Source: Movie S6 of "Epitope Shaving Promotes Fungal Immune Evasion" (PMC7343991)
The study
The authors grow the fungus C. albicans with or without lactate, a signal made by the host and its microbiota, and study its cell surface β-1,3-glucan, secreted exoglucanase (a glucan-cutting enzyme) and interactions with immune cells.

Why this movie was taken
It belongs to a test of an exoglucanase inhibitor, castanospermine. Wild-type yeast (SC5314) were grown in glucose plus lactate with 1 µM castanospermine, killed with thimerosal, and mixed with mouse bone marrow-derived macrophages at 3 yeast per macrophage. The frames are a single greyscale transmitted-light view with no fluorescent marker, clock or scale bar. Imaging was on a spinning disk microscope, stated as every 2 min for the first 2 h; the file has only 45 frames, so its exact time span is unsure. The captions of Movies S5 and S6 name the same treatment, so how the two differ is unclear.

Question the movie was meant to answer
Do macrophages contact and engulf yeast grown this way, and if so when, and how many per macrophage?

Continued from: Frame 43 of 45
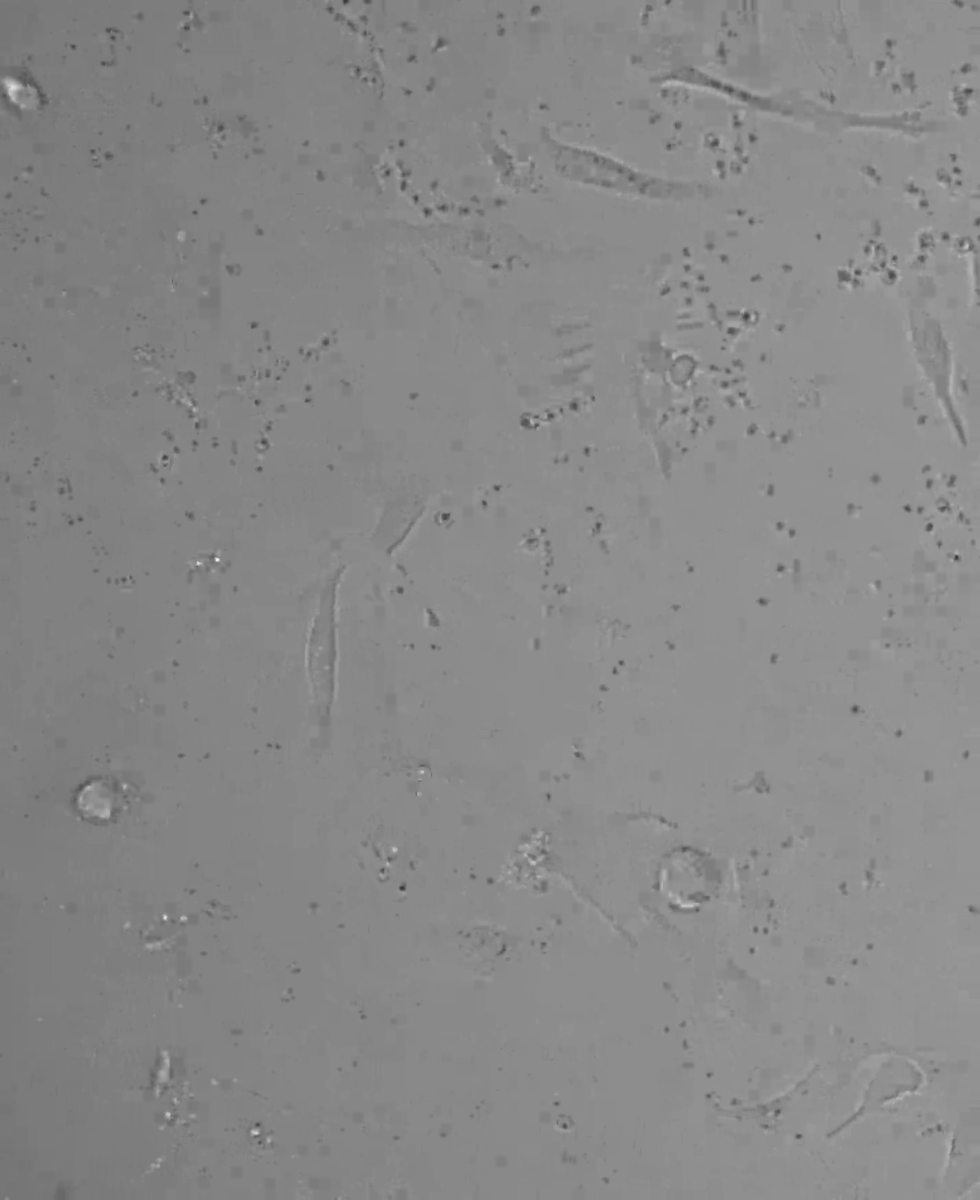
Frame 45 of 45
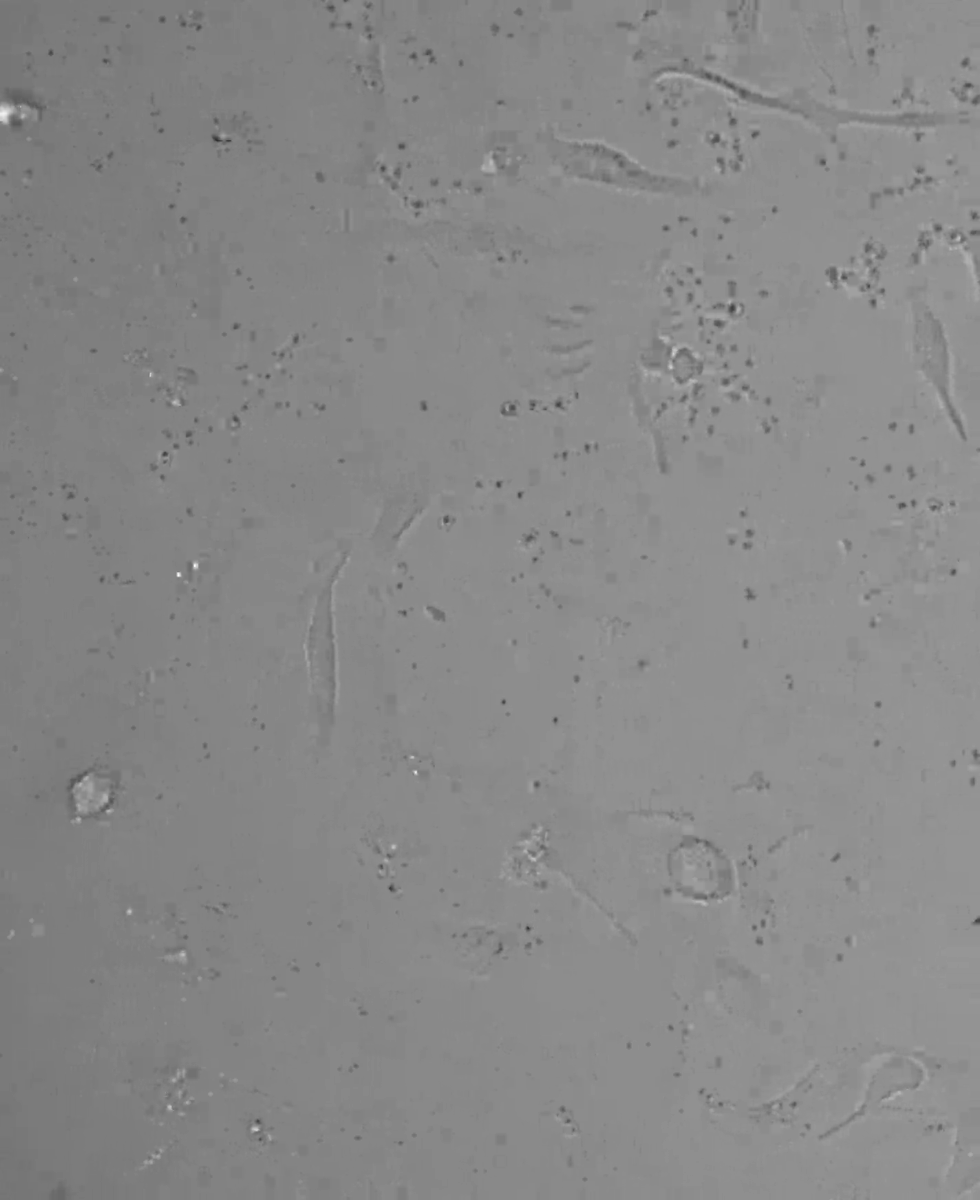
The macrophages end the movie still contracting and extending, some with yeast probably inside and many with yeast merely nearby. The upper spindle cell keeps at least four dark, yeast-sized bodies in a row within its outline as that part of the cell bends, so they travel with it. Ingestion is the simplest reading; firm attachment to its surface would look similar.

In the wedge-shaped macrophage, the remaining round body stays smooth for one frame, then becomes angular and ragged beside the main cell body. Its partner turned ragged before it blended in, so this may be a second lobe being drawn back as the cortex re-forms, although it has not merged and an overlying cell is possible. Yeast still surround this cell, but their arrangement loosens, so many are probably resting nearby rather than bound.

The long macrophage reaches further toward the field's edge, and a short side projection is now clear, probably through local actin assembly. The small cell beside the upper spindle cell becomes a granular patch with a bright spot, from rounding or damage.

The view supports contact, tethering and a few probable captures. A reliable count per macrophage is out of reach without depth or a label, and without an untreated comparison, castanospermine's effect cannot be judged here.

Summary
Bone marrow-derived macrophages meet killed yeast through settling, drift and their own reach, and a few probably engulf them. In other work, Dectin-1 binding to exposed β-1,3-glucan then drives actin-based engulfment. Times below assume 2 min per frame; if the 45 frames span the full 2 h, each is about 2.7 min and all times stretch by a third. At frame 1 most macrophages are spread or spindle-shaped, with yeast mainly free between them. By frames 2–4 (about 2–6 min) yeast line several macrophage edges. A chain that lands on a thin process at frame 4 lies inside a closed, club-shaped outline by frames 11–12 (20–22 min), rides in a bulge along the process, and is lost from it at frame 34 (66 min). Around frames 5–16 other retracting macrophages appear to pull yeast with them, while some contacts fail. The granular disc pushes its rim over yeast at frame 17 (32 min) and then contains small bodies. The chain at the wedge-shaped cell's tail swings, goes unseen at frame 32 and is probably back at 33–36. From frame 34 a spindle cell shows yeast-sized bodies inside its outline. Meanwhile macrophages repeatedly round, bleb and respread, and some long processes break. The two round bodies at frame 40 (about 78 min) more likely were lobes of one cell than daughters.

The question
The movie answers this partly. Macrophages come into contact with yeast by frame 2, possibly at frame 1, and yeast moving with retracting edges suggests binding. Engulfment is probable in three cells. The best case is one chain (a large yeast and at least two smaller bodies), enclosed seven or eight frames after contact, about 14–16 min, and held for about 22 frames. Published averages are 6.7 min for live and 4.2 min for UV-killed yeast in a macrophage line [PMC3305454], and lactate-exposed yeast take longer than glucose-grown ones in bone marrow-derived macrophages [PMC9765427]; a single chain here cannot be set against these. The round macrophage gains at least one steady internal body (frames 19–33), and the upper spindle cell about three at frame 34 and at least four by frames 42–45. Transmitted light cannot fully separate yeast inside from yeast above or below, and the chain's loss could mean release or a wrapping that never sealed. Most other contacts stay outside, so an average per macrophage cannot be given. Without an untreated comparison, the movie says nothing about castanospermine's effect.

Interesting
1. A thin process parts where a yeast chain lies on it, and the stub then encloses the chain and carries it along (frames 4–33). Capture may happen on a process rather than at the cell body, with transport afterwards. I am fairly confident of the enclosing outline, less of a sealed phagosome, and do not know whether the yeast caused the break. A membrane label, an outside-only yeast stain and optical sections would test it.

2. Several macrophages round, bleb and respread without visible capture (the granular disc in frames 4–6, one of the upper paired spindle cells at frames 29–32, probably the wedge-shaped cell in frames 40–45). This could be reversible cortical contraction or stress. I am fairly confident of the shape changes in the first two. A membrane label, a death dye and macrophages filmed without yeast would separate these.

3. Fewer spread macrophages and long processes are visible by frames 38–45 than at frame 1. Light damage, residual thimerosal or a response to yeast could cause loss of adhesion. But detail fades to about frames 20–25 and largely recovers near frame 29 in this movie, and in much the same way in companion movies under other conditions, so imaging explains part of it and my confidence is low. Cytoplasmic and viability dyes, reduced light and well-washed or heat-killed yeast would test this.

